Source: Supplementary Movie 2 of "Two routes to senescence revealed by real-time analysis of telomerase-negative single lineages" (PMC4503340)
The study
The authors use a microfluidic device to follow individual budding yeast (Saccharomyces cerevisiae) lineages over many divisions, and test how cells behave once telomerase, the enzyme that maintains chromosome ends, is inactivated.

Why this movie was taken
It is one example lineage of the TetO2-TLC1 strain (yT528, haploid W303), in which doxycycline represses the telomerase RNA gene. Cells are loaded in a chamber and can divide into a narrow dead-end microcavity; the cell at its tip is tracked, and may be replaced by its own daughter. Single panel: phase contrast (grey) overlaid with Cdc10-mCherry (red), which marks the septin ring at the bud neck from bud formation to cytokinesis. Doxycycline was added after about 19 h in the device; that this is about 19 h on the printed clock is likely but not stated. Medium flows constantly at 30 °C. Images were acquired every 10 min; the file's distinct frames appear to be about 20 min apart. The clock runs from 0 to 88 h. No scale bar.

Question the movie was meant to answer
How do division timing, cell appearance and fate in a single lineage compare before and after telomerase is switched off?

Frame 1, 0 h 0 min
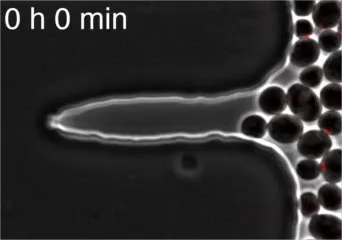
These are haploid budding yeast, each of which grows a bud, partitions its chromosomes through the bud neck and releases a daughter. Septins, reported by Cdc10-mCherry, assemble at that neck when the bud emerges and stay until cytokinesis, so the time between successive rings measures the cell cycle. At each replication the chromosome ends lose a little DNA. Telomerase, which copies repeats from its TLC1 RNA, normally offsets this loss, so a lineage can divide indefinitely. Doxycycline will later shut off TLC1; from other work, telomeres then shorten by a few base pairs per generation, until a critically short end triggers the DNA damage checkpoint and arrest before anaphase. The experiment asks when and how that happens in one lineage.

For now TLC1 should still be expressed, and the population looks healthy and proliferating: the cells are compact, round to oval and of mixed sizes, as expected of mothers and newer daughters. Several small–large pairs in the chamber carry Cdc10 at their junction, marking budded cells, while many others show no ring and are probably in G1, or have a ring too faint or out of focus. The microcavity is still empty. A small cell sits at its mouth beside a larger one with no visible ring between them, so their kinship is uncertain; growth and budding there could push the founder of the lineage inward.

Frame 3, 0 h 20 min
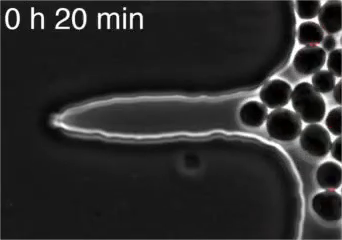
The population is still growing, as expected while TLC1 is expressed. The clearest case is the budded pair near the chamber wall. Its smaller cell enlarges markedly over 20 min while Cdc10 stays at the neck, so this is bud growth before septin disassembly: secretion and wall synthesis are directed into the daughter, and cytokinesis has not yet happened. A very small cell now lies beside that pair and could be a young bud, though its parent is unclear. The oval cell behind the mouth has become two-lobed, either a bud enlarging or a neighbour overlapping it; no ring settles which.

The cell at the microcavity mouth grows only slightly and still shows no bud or ring, consistent with a G1 cell gaining size before Start. It shifts away from the wall as its neighbours rearrange, and other cells leave a gap along the chamber wall, probably through crowding and flow. The microcavity remains unoccupied, so the lineage has not yet been founded inside it.

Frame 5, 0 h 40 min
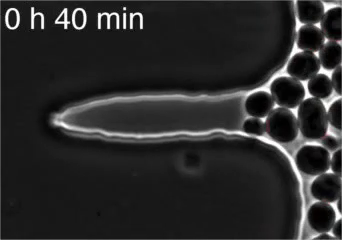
The larger cell just behind the microcavity mouth has passed Start and is now growing a bud. A small bud appears beside the wall and enlarges substantially within 20 min, with Cdc10 between it and the mother. Probably Cdc42 has polarised actin and secretion to this site, with septins confining growth to the bud while the mother replicates its DNA. The smaller mouth cell grows little and remains unbudded. If it is this mother's previous daughter, that fits the longer G1 of newborn cells, and the adjacent bud would fit haploid axial budding, but their kinship is still a guess.

The oval cell behind them has also begun a new bud, with Cdc10 at its base; this weakens the earlier idea that its two lobes were a bud enlarging. In the budded pairs along the chamber wall, Cdc10 fades from the junctions, consistent with septin disassembly around cytokinesis. The population therefore keeps cycling asynchronously, and the new bud could grow into the still-empty microcavity.

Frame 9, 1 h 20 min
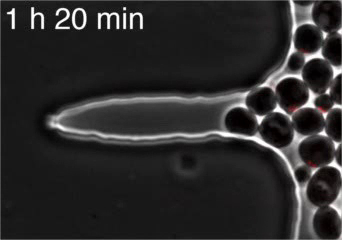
The mother behind the microcavity mouth has completed a budded phase, and her daughter now lies in the entrance as a candidate founder of the tracked lineage. The bud grew rapidly while its mother changed little in size, reaching nearly her size by 1 h 0 min with Cdc10 still at the neck. The ring is gone by 1 h 10 min and the daughter barely grows afterwards, consistent with cytokinesis and septin disassembly. Visible budding therefore took roughly 30–50 min, a useful pre-doxycycline reference. Probably, mitotic exit triggered the split once the chromosomes had segregated, though DNA is not visible here. The paler body in the mother is probably her vacuole, and its change of shape may partly reflect focus.

Neighbours are passing Start. Small buds emerge beside the chamber wall, with Cdc10 at their bases, and enlarge within about 10 min. Neither the new daughter nor her mother has formed a new ring, so both are probably in G1.

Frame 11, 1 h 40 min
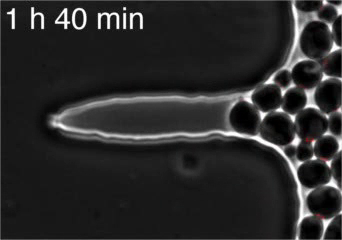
The cells around the microcavity mouth are entering a new round of division, probably including the candidate founder. A faint Cdc10 signal and a speck appear on the wall-facing edge of this daughter by 1 h 40 min, after slight growth. This is probably septin assembly and an incipient bud, suggesting Start roughly half an hour after separation. Her large birth size may have shortened G1. Her presumed mother may be rebudding too: a small bud, with only faint Cdc10, emerges beside her after 1 h 30 min.

The sequence is clearest in the large neighbour behind them. Cdc10 marks its edge before a separate bud is visible, a small bud follows at that site by 1 h 30 min, and it enlarges by 1 h 40 min. Septins thus precede bud outgrowth. The other mouth cell also grows a bud, with faint Cdc10 at its base. Older buds keep enlarging and wedge between neighbours, but the microcavity beyond its mouth remains empty.

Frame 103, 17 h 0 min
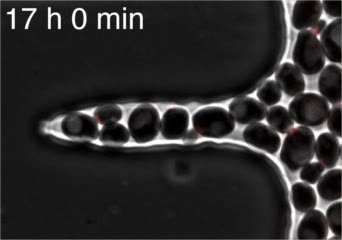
The lineage chamber is now established. A front cell enters the microcavity and is driven inward as daughters budded behind it fill the space: it nears the tip by about 10 h, a bud fills the tip itself by about 12 h, and at 17 h cells occupy the cavity from tip to mouth. Whether this front cell descends from the earlier candidate founder is not traced here. Because the cavity is dead-ended, growth probably pushes surplus cells outward, where flow can remove them.

The tip cell is budding toward the mouth, so it should keep its place as the mother. Cdc10 appears on its mouth-facing shoulder by 16 h 10–20 min, the bud is distinct by 16 h 30 min, and the ring persists at 17 h. This unfinished budded phase, about 40–50 min so far, is still within the earlier 30–50 min. The cell just behind has a bud by 16 h 0 min and loses its ring about 50 min later, a similar schedule.

Many cells now show large pale vacuoles, perhaps reflecting mother age or adaptation to the device. Doxycycline has probably not been added, so they do not suggest telomere loss; this is the telomerase-positive baseline.

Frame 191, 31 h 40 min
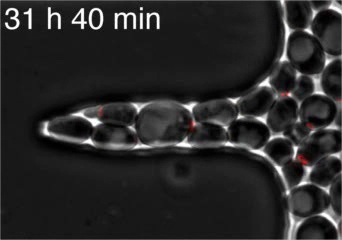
The lineage is still dividing, probably about 12 h after doxycycline was added, so losing TLC1 has not yet stopped the cell cycle. The tip changes hands when a cell buds into the dead end: daughters take over at about 20 h and again at about 21 h 50 min. The second keeps the tip for seven hours, budding toward the mouth and swelling around a huge vacuole, until she buds into the tip at about 29 h and her daughter displaces her. That daughter assembles Cdc10 at her tip-facing end by 30 h 10 min and buds in turn; the ring is gone by 31 h 30 min.

Budded phases mostly last 40–80 min. One, from 22 h 20–30 min to 24 h, lasts 90–100 min, but more divisions follow, so it is not lasting arrest. The lag before arrest is expected: from other work, telomeres lose only a few base pairs per generation, so the reserve should last many divisions.

The very large cell behind the tip is therefore the displaced mother, born only about 10 h earlier. She has released six daughters, few for a yeast mother, and a ring on her mouth-facing side by 31 h 30 min suggests another. Her latest daughter buds almost immediately. Her swelling thus reflects neither old replicative age nor senescent arrest.

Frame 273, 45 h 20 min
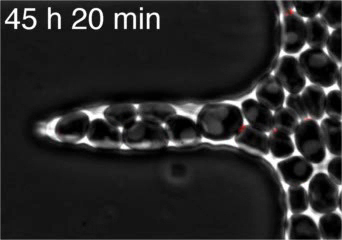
The lineage is still cycling normally, probably about 26 h after doxycycline. At the tip, the elongated cell assembles Cdc10 on its mouth-facing side and has a small bud by 44 h 20 min. The ring is gone by 45 h 0 min, and the tip cell keeps its place with its daughter behind it. This budded phase of roughly 40 min matches the pre-doxycycline 30–50 min, so nothing suggests a checkpoint-prolonged metaphase.

The large cell just behind the tip cell buds almost in parallel. Nearer the mouth, a vacuolated cell loses one ring by 43 h 50 min and has another by 44 h 20 min, so it re-enters the cycle quickly. That ring still marks its neck an hour later, beside a well-grown bud, perhaps a slower mitosis, but one unfinished cycle cannot show telomere damage.

The hugely swollen cell is no longer recognisable, probably displaced toward the mouth. Telomeres have probably shortened over many divisions, without any end yet becoming critically short in this lineage.

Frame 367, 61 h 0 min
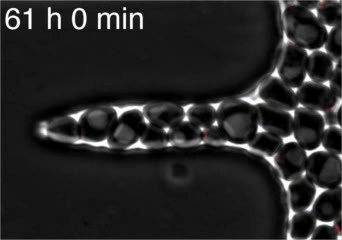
The lineage is still cycling without a visible checkpoint delay, probably about 42 h after doxycycline. Since 45 h 20 min successive tip cells have started about eleven budded phases, roughly 60–110 min apart. In the latest, the tip cell assembles Cdc10 at its tip-facing end by 60 h 0 min and grows a bud into the dead end. Septins persist at the neck through 60 h 50 min and have almost vanished by 61 h 0 min, consistent with cytokinesis. This budded phase of roughly an hour falls within the earlier range. The daughter takes over the tip: from other work, daughters reset replicative age but inherit already shortened telomeres.

The large vacuolated cell divides on a similar schedule, again arguing that swelling here is not arrest. Bud growth in the cavity probably pushes her toward the mouth, while one nearby pair still retains its ring.

Counted at the tip, about 28 divisions have followed the likely time of doxycycline addition, one every 90 min or so. At the 3–5 bp lost per division known from other work (PMC13168691), telomeres that start near 300 bp may be about 100 bp shorter, probably still sufficient to prevent sustained checkpoint signalling.

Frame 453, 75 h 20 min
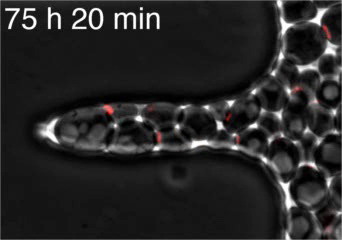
The tip lineage has now met its first strongly prolonged division, beginning probably about 52 h after doxycycline. A daughter inherits the tip at about 68 h 20 min and stays there, enlarging to roughly three times her initial outline area. Her first budded phase is ordinary, about an hour near 70 h. In the next, Cdc10 appears at 71 h 10 min and stays until 74 h 20 min, about 190 min against the usual 40–80, while mother and bud keep growing. Growth with delayed division fits a G2/M checkpoint delay, although DNA is not visible. In other telomerase-negative lineages such long cycles depend on the DNA damage checkpoint and can end by adaptation, division without repair (PMC8502270).

The delay is not yet permanent. The ring is gone by 74 h 30 min, new septins brighten on her mouth-facing shoulder from 74 h 40 min, and her presumed daughter is budding by 75 h 0 min.

Neighbours are affected too. At least one cell behind the tip collapses into a refractile remnant between 69 h 10 min and 69 h 20 min. In the chamber, a bud emerging beside the wall at about 72 h 30 min swells into one of the largest cells in view while its neck ring persists, about 170 min by 75 h 20 min. A critically short telomere could explain this; so could other damage.

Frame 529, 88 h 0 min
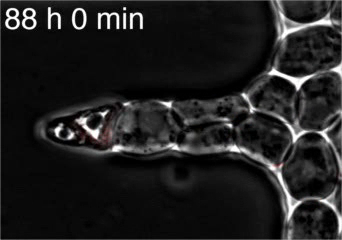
The lineage has ended in arrest and death, probably about 67 h after doxycycline. The tip cell keeps the shoulder ring begun at 74 h 40 min for about three hours, loses it by 77 h 50 min, then assembles another at about 78 h 40 min and holds it for seven hours, until 85 h 40 min. She more than doubles in outline area meanwhile. This third successive prolonged budded phase fits critically short telomeres activating Mec1 and Rad53 and blocking anaphase while growth continues; other lineages end in 2–4 extremely long cycles (PMC13168691). The ring is gone by 85 h 50 min, consistent with late cytokinesis, perhaps after checkpoint adaptation, though chromosome segregation is unseen. Between 86 h 20 min and 86 h 30 min she collapses into a shrunken, refractile remnant, consistent with membrane failure. Its diffuse signal is probably dead-cell fluorescence. The adjoining cell, probably her last daughter, bulges into the freed space.

Nearly all surviving cells are now much larger than at 75 h 20 min, so growth has outpaced division. Population-wide enlargement makes mother ageing alone unlikely, though device stress remains possible.

Arrest is not complete. The probable last daughter assembles her own ring at 86 h 10 min and loses it by 87 h 20 min. Another cavity cell holds a ring from about 84 h to 87 h 30 min, and a chamber pair from 85 h 10 min to 87 h 50 min; both then lose it, suggesting slow cytokinesis.

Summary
Budding yeast divide by growing a bud through a septin ring, marked by Cdc10, which assembles near bud emergence and disassembles around cytokinesis. Telomerase normally restores the DNA that chromosome ends lose at replication. At 0–2 h, compact cells cycled asynchronously, with one visible budded phase of about 30–50 min. Cells entered the microcavity, neared its tip by about 10 h and filled it by 17 h. After doxycycline (probably about 19 h), the tip lineage kept dividing for about 52 h: some 33 divisions, one every 95 min or so, with budded phases mostly of 40–80 min and one of 90–100 min near 23 h. Daughters repeatedly replaced their mothers at the tip. This lag fits gradual telomere shortening. From 71 h the last tip cell, born at about 68 h 20 min, held three successive rings for about 190 min, three hours and seven hours, enlarging throughout. The last ring vanished by 85 h 50 min and she died between 86 h 20 min and 86 h 30 min. Her surviving neighbours are greatly enlarged, probably because checkpoint arrest blocked division while growth continued.

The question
Largely answered for this lineage. Division timing stays near its earlier range for tens of divisions, then slows abruptly: three prolonged budded phases, the last by far the longest, precede death. This matches the 2–4 extremely long terminal cycles reported for other telomerase-negative lineages (PMC13168691). Cell appearance changes in parallel: cells are compact at 0 and 1 h 20 min, vacuolated but dividing at 17 and 61 h, and greatly enlarged by 88 h. Large vacuoles alone are not senescence, since the hugely swollen cell at 31 h was a mother only about 10 h old that was still dividing. A telomerase-positive lineage from the same study (Supplementary Movie 1) stays compact through almost 96 h, which argues against time in the device alone. It is a different strain without a septin marker, and its doxycycline exposure is not known here. Telomere length and checkpoint activity are not visible, so telomere loss remains the probable cause. The division count is approximate because some rings are faint.

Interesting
First, the enlarged survivors at 88 h have lost much of their earlier phase contrast and contain small dark granules. This could mean cytoplasmic dilution, as reported in other oversized yeast (PMC6386581), with lipid droplets or damaged organelles. The change is clear, but its cause is a guess. Quantitative phase imaging with lipid, vacuole and aggregate markers would test it.

Second, cells in both cavity and chamber enlarge within the same late period, but not in step: at 80 h giant cells still lie beside compact ones, and only by 88 h are nearly all large. They may share similar telomere reserves, with each cell's shortest telomere setting its own time; shared ancestry or local stress is also possible. Lineages in separate cavities, with a Rad53 activity reporter, would distinguish these.

Third, the tip cell dies about 40 min after her seven-hour ring disappears, while the adjoining cell, probably her last daughter, survives and has already begun her own ring. The two round bodies in the remnant lie within the single collapsed cell, so she did not visibly die with that bud attached. She may have forced mitosis through adaptation and died from mis-segregated chromosomes, or simply become too large to stay intact. Confidence is low. A histone marker with an adaptation-defective mutant would test it.

